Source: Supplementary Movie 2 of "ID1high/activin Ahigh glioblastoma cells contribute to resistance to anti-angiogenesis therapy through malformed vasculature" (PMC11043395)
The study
The authors ask how glioblastoma cells with high levels of the protein ID1 affect nearby endothelial cells and the response to anti-angiogenesis therapy. One secreted factor they test on endothelial cells is activin A, a member of the TGF-β superfamily. They use mouse tumour grafts, cultured human umbilical vein endothelial cells (HUVECs) and a 3D microchip in which HUVECs form a vascular network.

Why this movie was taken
It is the activin A-treated condition (10 ng/mL; label "Activin A" printed in the frames) of a live permeability assay in the 3D-vasculogenesis microchip. Supplementary Movie 1 is the companion without activin A. Grey is the transmitted-light (ESID) image of the HUVEC network; red is 500 kDa TRITC-dextran, a fluorescent tracer perfused into the network. Single panel, 25 frames; the frame interval and total duration are not stated and no clock is printed. Scale bar 100 µm. The paper does not name the dark wedge shapes at the left and right edges.

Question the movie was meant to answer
In a HUVEC network treated with activin A, where is the red dextran relative to the lumen structures, and does its distribution or intensity change over time?

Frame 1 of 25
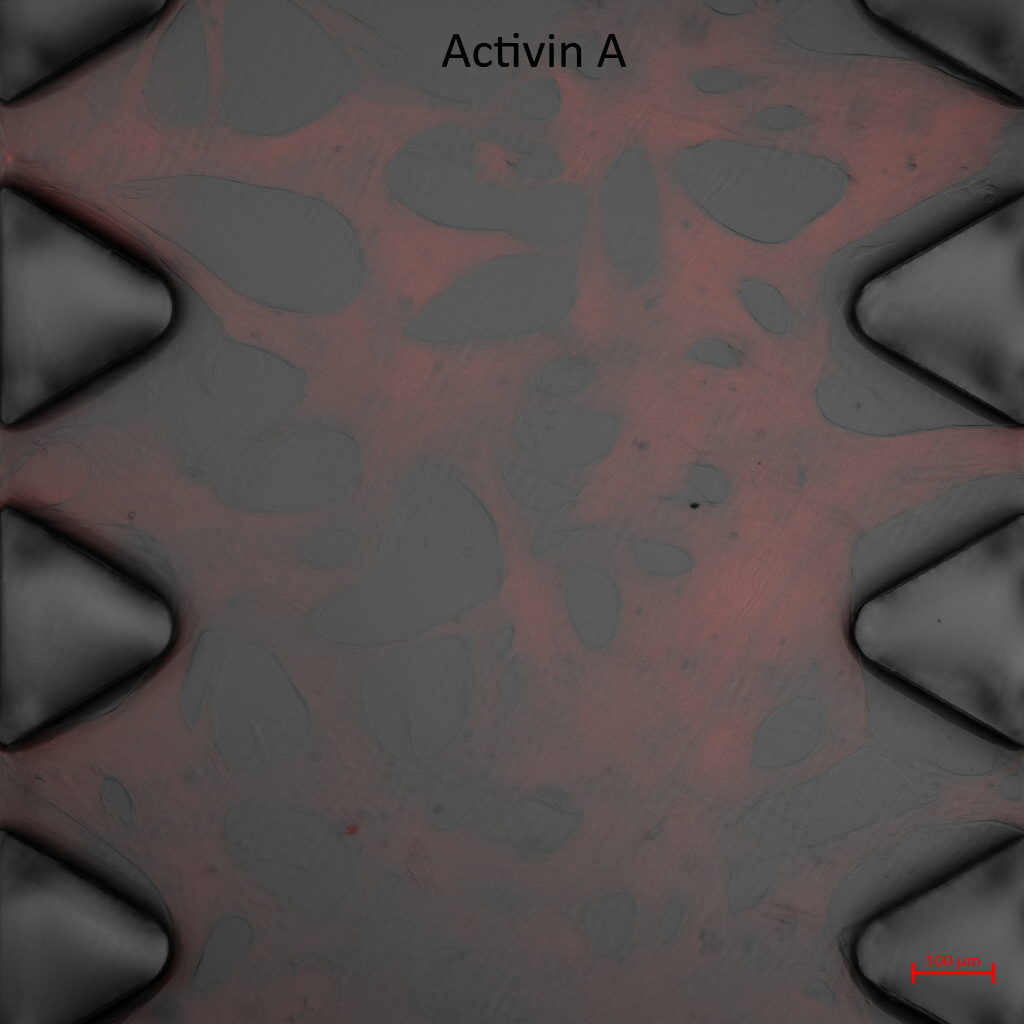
The HUVECs have assembled into a broad, interconnected vascular bed: wide lumens lined by endothelium run around rounded islands that are probably the supporting hydrogel left between the vessels. The dark wedges are probably the chip's posts; in a comparable chip, porous fences hold the gel lane and lumens open through them into the medium lanes (PMC7884354), so tracer could enter between the posts.

In such networks, endothelial cells hold solutes in the lumen through junctions built around VE-cadherin. A 500 kDa dextran is large enough that an intact wall should largely retain it, so its appearance in the islands would report substantial leak through loosened junctions, gaps or vesicular transport. Activin A signals through type I and II receptors to SMAD2/3, and the assay asks whether endothelium exposed to it still holds the tracer.

At this moment the network is already perfused. Dextran fills the continuous spaces and passes between the posts, while most islands show none and have sharp borders, so the barrier is largely retaining it. The exception is the teardrop-shaped island beside the upper left post: its tapered, gap-facing end already holds tracer that fades out about 150 µm inward, so a leak is under way there. The lumens are fainter toward the lower left, perhaps from incomplete filling or thinner vessels. One island in the upper centre encloses a small bright patch, a local leak or a small vessel crossing it.

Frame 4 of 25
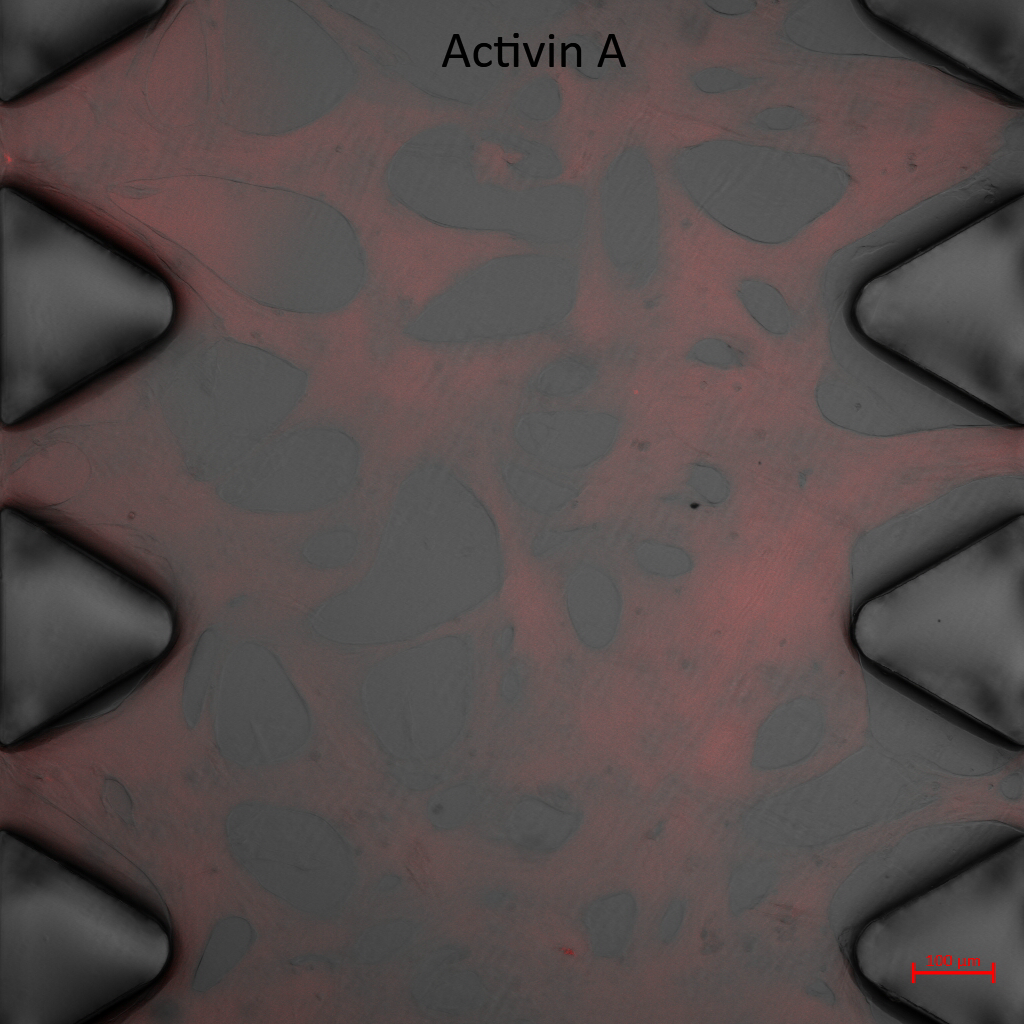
The leak that was already present in the teardrop-shaped island now advances and appears in its neighbours by the upper left posts, while most other islands still exclude dextran. In the teardrop the graded front has moved roughly 100 µm from the tapered end in three frames, leaving the rounded end dark. Because bright lumen also borders that rounded end, the wall there is still holding. Two islands above it fill too, the smaller almost completely and the larger only on its post-facing side.

This points to a focal entry, probably a junctional gap or a poorly sealed gel edge near the side channel, followed by diffusion or slow interstitial flow. The supply may come from the channel rather than from the vessels alongside: the tapered gel is already brighter than its flanking lumen, and the lumen in the post gap brightened throughout while central lumens first dimmed slightly and then recovered. A deeper layer of tracer in the gel than in the vessel could also make it look brighter.

The endothelial outlines stay put, so there is no visible retraction. Without the untreated companion, this leak cannot be assigned to activin A.

The lower left lumens brighten around still-dark islands, supporting incomplete filling earlier. The upper central patch barely changes, which weakens the idea of an actively spreading leak there.

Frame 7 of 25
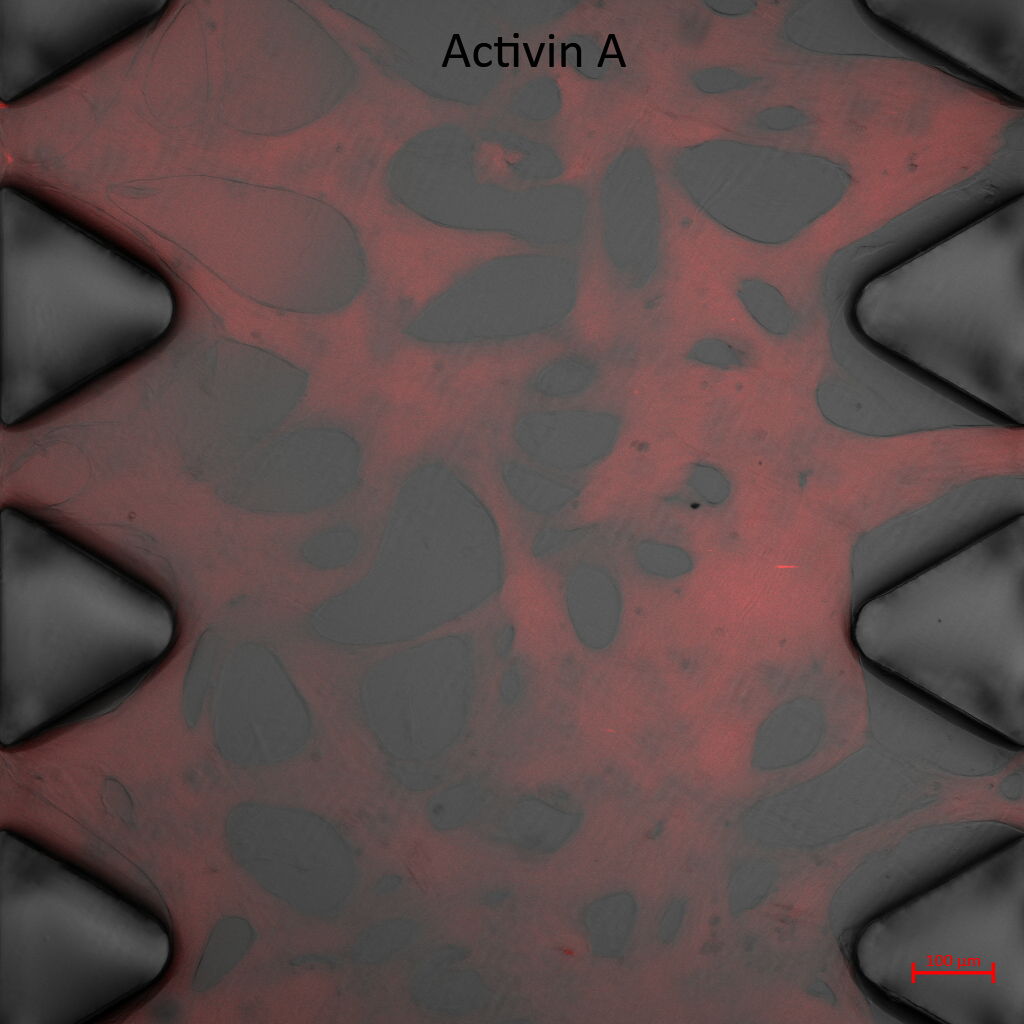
Dextran is still being loaded into the lumens, and the leak stays confined to a few islands by the left posts. The lumens brighten steadily, most strongly on the side opposite those posts, so rising brightness alone reports filling, not permeability. Brief bright streaks, each seen in only one frame, are probably tracer aggregates carried by flow through open vessels.

The front in the teardrop-shaped island has moved another 75 µm or so and first tracer has reached the rounded end, which is still much dimmer than the body. The front is slowing and broadening as it goes, which suits continued entry from the tapered end and diffusive spread through the gel better than steady flow. A wall leaking at the rounded end would have brightened that end first, so its endothelium seems to be holding. The island just below gains faint tracer, strongest on its post-facing side, possibly a second entry site.

Most other islands, including those against the opposite posts, stay dark and sharply bounded despite more dextran beside them. Their endothelium therefore still retains this large tracer, arguing against a uniform barrier collapse at this stage.

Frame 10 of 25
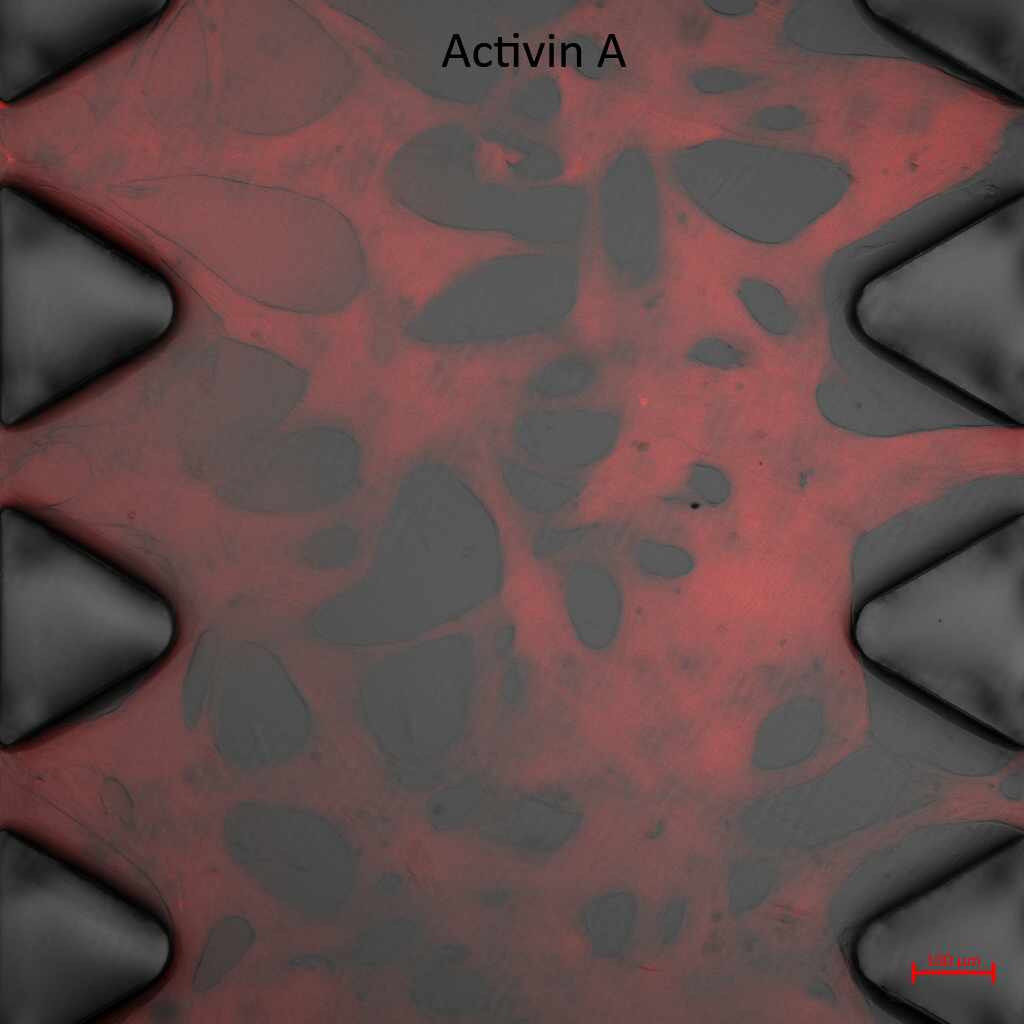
The leak now reaches past the islands nearest the left posts, while dextran loading continues. In the teardrop-shaped island, the body has matched the adjoining lumen but the rounded end is still only about 60% as bright, so the gel is evening out slowly rather than being at balance. The island below it has a clear haze across its width, which strengthens the case for a second, slower entry site.

Fresh faint tint appears in that island's oval neighbour, in the small oval beside it and in the left lobe of the curved upper central island. In the curved island the tracer is strongest just inside the outer left wall and fades toward the bright patch, so it is entering from the left and the patch is not its source. Such gradients inside an island are hard to explain by out-of-focus lumen alone.

Islands beside the opposite posts and most other central ones remain dark although the lumens around them have brightened. A steeper concentration difference has therefore not produced visible leakage there, and the endothelial outlines show no retraction or new gaps.

One bright aggregate barely shifts between the last two frames, and another, in a lower lumen, stayed in place until frame 9 and is now gone. Some aggregates therefore lodge against the wall or sit in slow flow before being released.

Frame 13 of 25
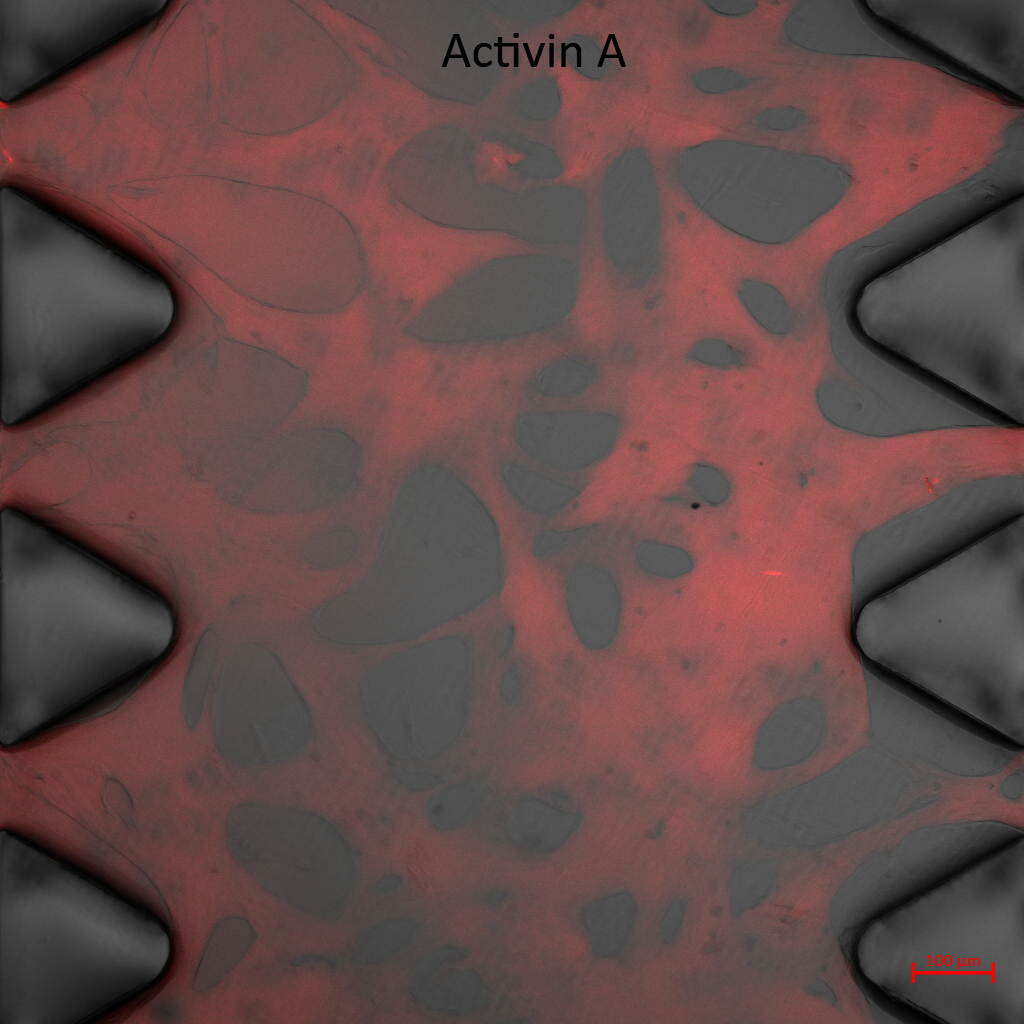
The leak is moving inward from the left posts in several gel islands at once, while the islands on the opposite side still exclude the dextran. The island below the teardrop has gained tracer across its area, supporting a slow second entry. Its oval neighbour carries a haze graded from the post-facing side toward a darker far end, so tracer may pass through gel that joins the two, or cross their shared wall.

The curved upper central island deepens, and its gradient still falls away from the outer left wall and is lowest beside the bright patch. The patch is therefore more likely a small tracer-filled vessel than the site of the leak. The leaf-shaped island beneath it now takes up tracer at its tapered, post-facing end, the comma-shaped island shows a first trace in its tail, and two islands at the lower left carry a faint tint.

Out-of-focus lumen signal could add to these hazes, but islands beside the brightest lumens and the opposite posts stay dark, so it is unlikely to be the main cause. In each island the tracer is strongest on the side facing the left posts, whichever vessel lies next to it, which suggests a common direction of supply. The endothelial outlines hold their position, so any openings are probably too small to resolve here.

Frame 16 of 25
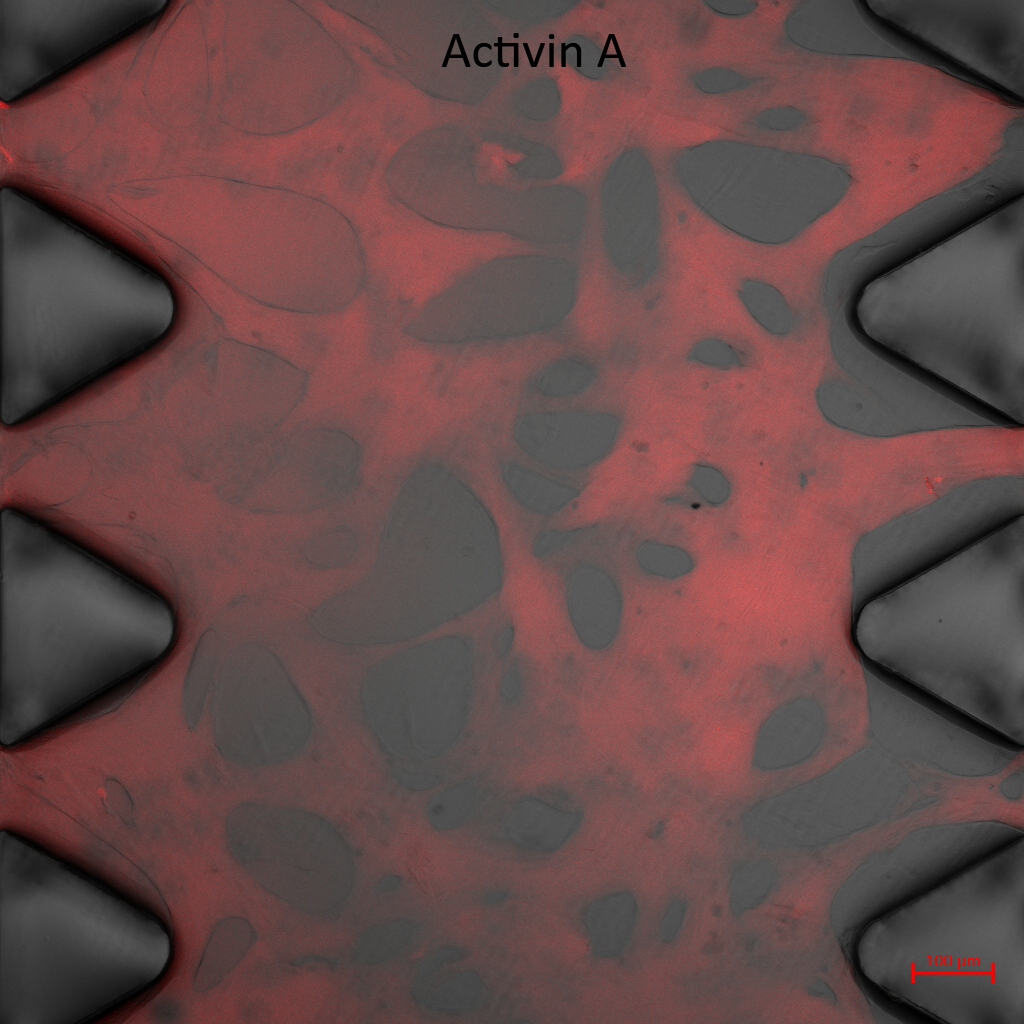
The leak keeps working inward from the left posts, now slow and graded rather than as a sharp front. The island below the teardrop is close to the dimmer lumen on its post side, though only about two thirds of the brighter one beyond it. Its oval neighbour has taken up more dextran toward its once-dark far end, and the small oval next to it is now roughly half as bright as its lumen.

In the leaf-shaped island tracer has spread from the tapered end toward the middle, while the rounded end stays almost dark. The comma-shaped island follows the same course, tinted in its post-facing tail while its broad body is nearly dark. The curved upper central island is more tinted, with tracer extending along its lower arm.

The lumens on the opposite side barely brighten over these frames, so loading there is slowing, and the islands among them remain dark. Position, rather than local tracer level alone, therefore predicts leakage. The cause could be weaker junctions near those posts, or dextran spreading through connected gel from a few entry points. The endothelial outlines remain intact, with no visible retraction.

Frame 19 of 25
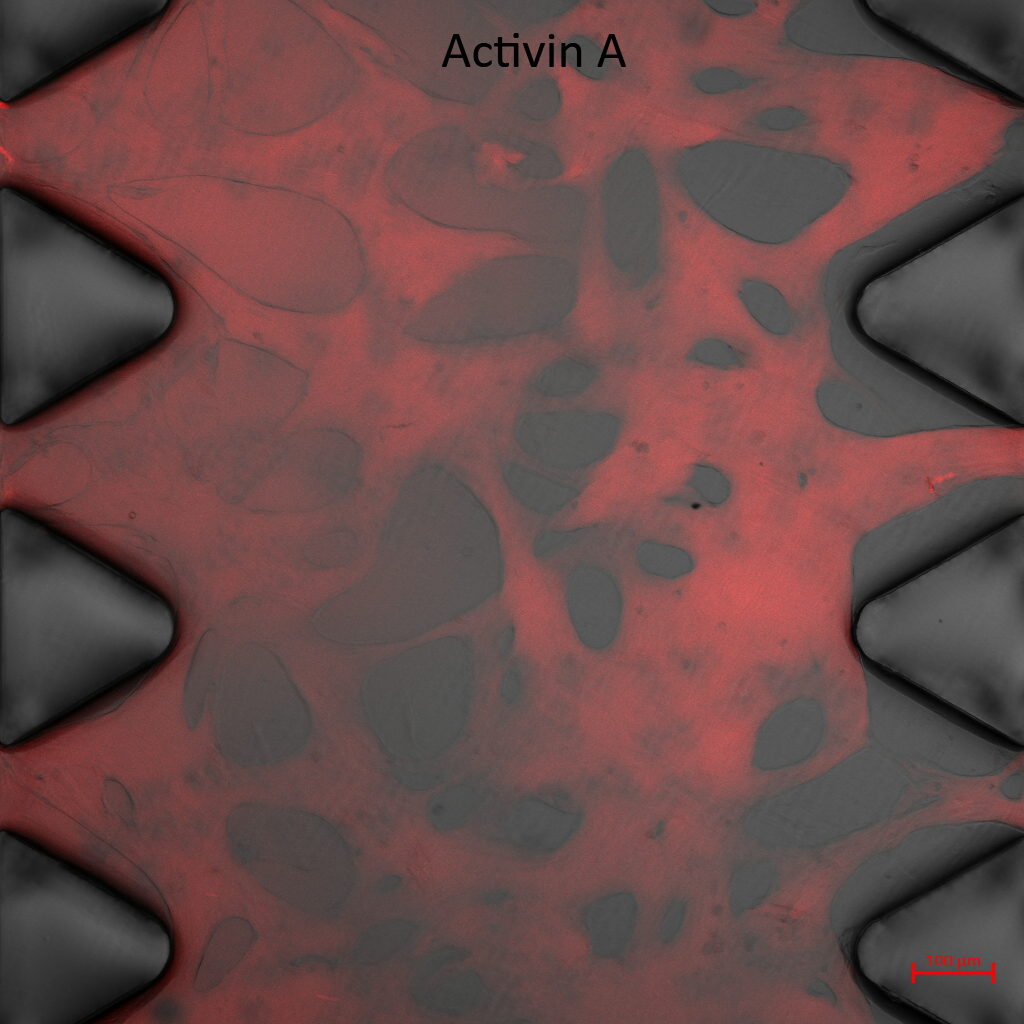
The leak keeps spreading slowly through the post-facing half of the network, with no new abrupt failure. The leaf-shaped island beneath the curved upper central one now holds tracer along most of its length, still strongest at its tapered, post-facing end. In-plane, tracer-filled lumen separates it from the teardrop, so dextran probably crossed its own wall or travelled through gel above or below the vessels. The curved island deepens too, and tint reaches well along its lower arm. Such gradients suggest local entry followed by slow transport of this large tracer through the gel.

In the comma-shaped island the front has moved from the tail into the broad body, leaving its far side nearly dark. The oval below the teardrop's neighbour has lost more contrast. The lower left islands are tinted as well, strongest on their post-facing sides; overlying lumen is a poor explanation, because islands beside much brighter lumen elsewhere show none. The tall oval beside the curved island shows the barest trace along its near edge.

The lumens are brightening again after their pause, so the tracer supply has not levelled off. Endothelium around islands near the opposite posts still retains the dextran, and outlines stay fixed, so the barrier loss remains regional, without visible retraction.

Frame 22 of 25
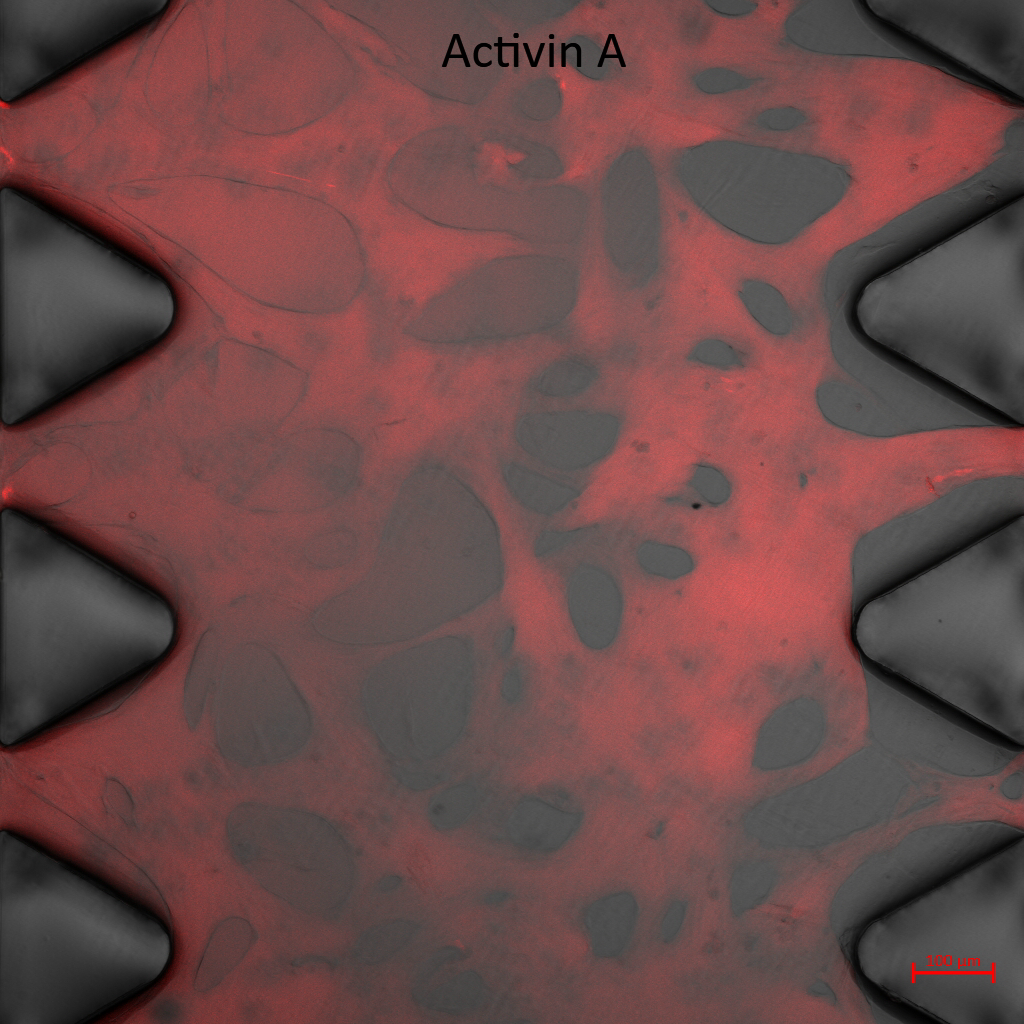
The leak is now deepening mainly in islands already breached, and only one or two more are joining. In the curved upper central island, dextran has spread along the lower arm, flattening the earlier gradient, and the leaf-shaped island is tinted to its rounded end. Both remain dimmer than their lumens, so entry is probably slow enough for the tracer to spread through the gel as it arrives.

The comma-shaped island's broad body carries more tint and its tail has lost more contrast, as expected if dextran entered near the tail and moved inward. Slow entry along its long wall could look similar.

The tall oval beside the curved island now has a faint tint, strongest on the side facing that island and fading toward the opposite posts, so the same inward order extends one island further. The small stacked islands nearby show only a trace, although they lie close to leaking gel and bright lumen. Dextran is therefore not spreading freely through all the gel; the endothelium around these islands still largely retains it. Near the opposite posts, islands beside the brightest lumens remain dark. The vessel outlines have not visibly retracted, leaving the leak regional and gradual.

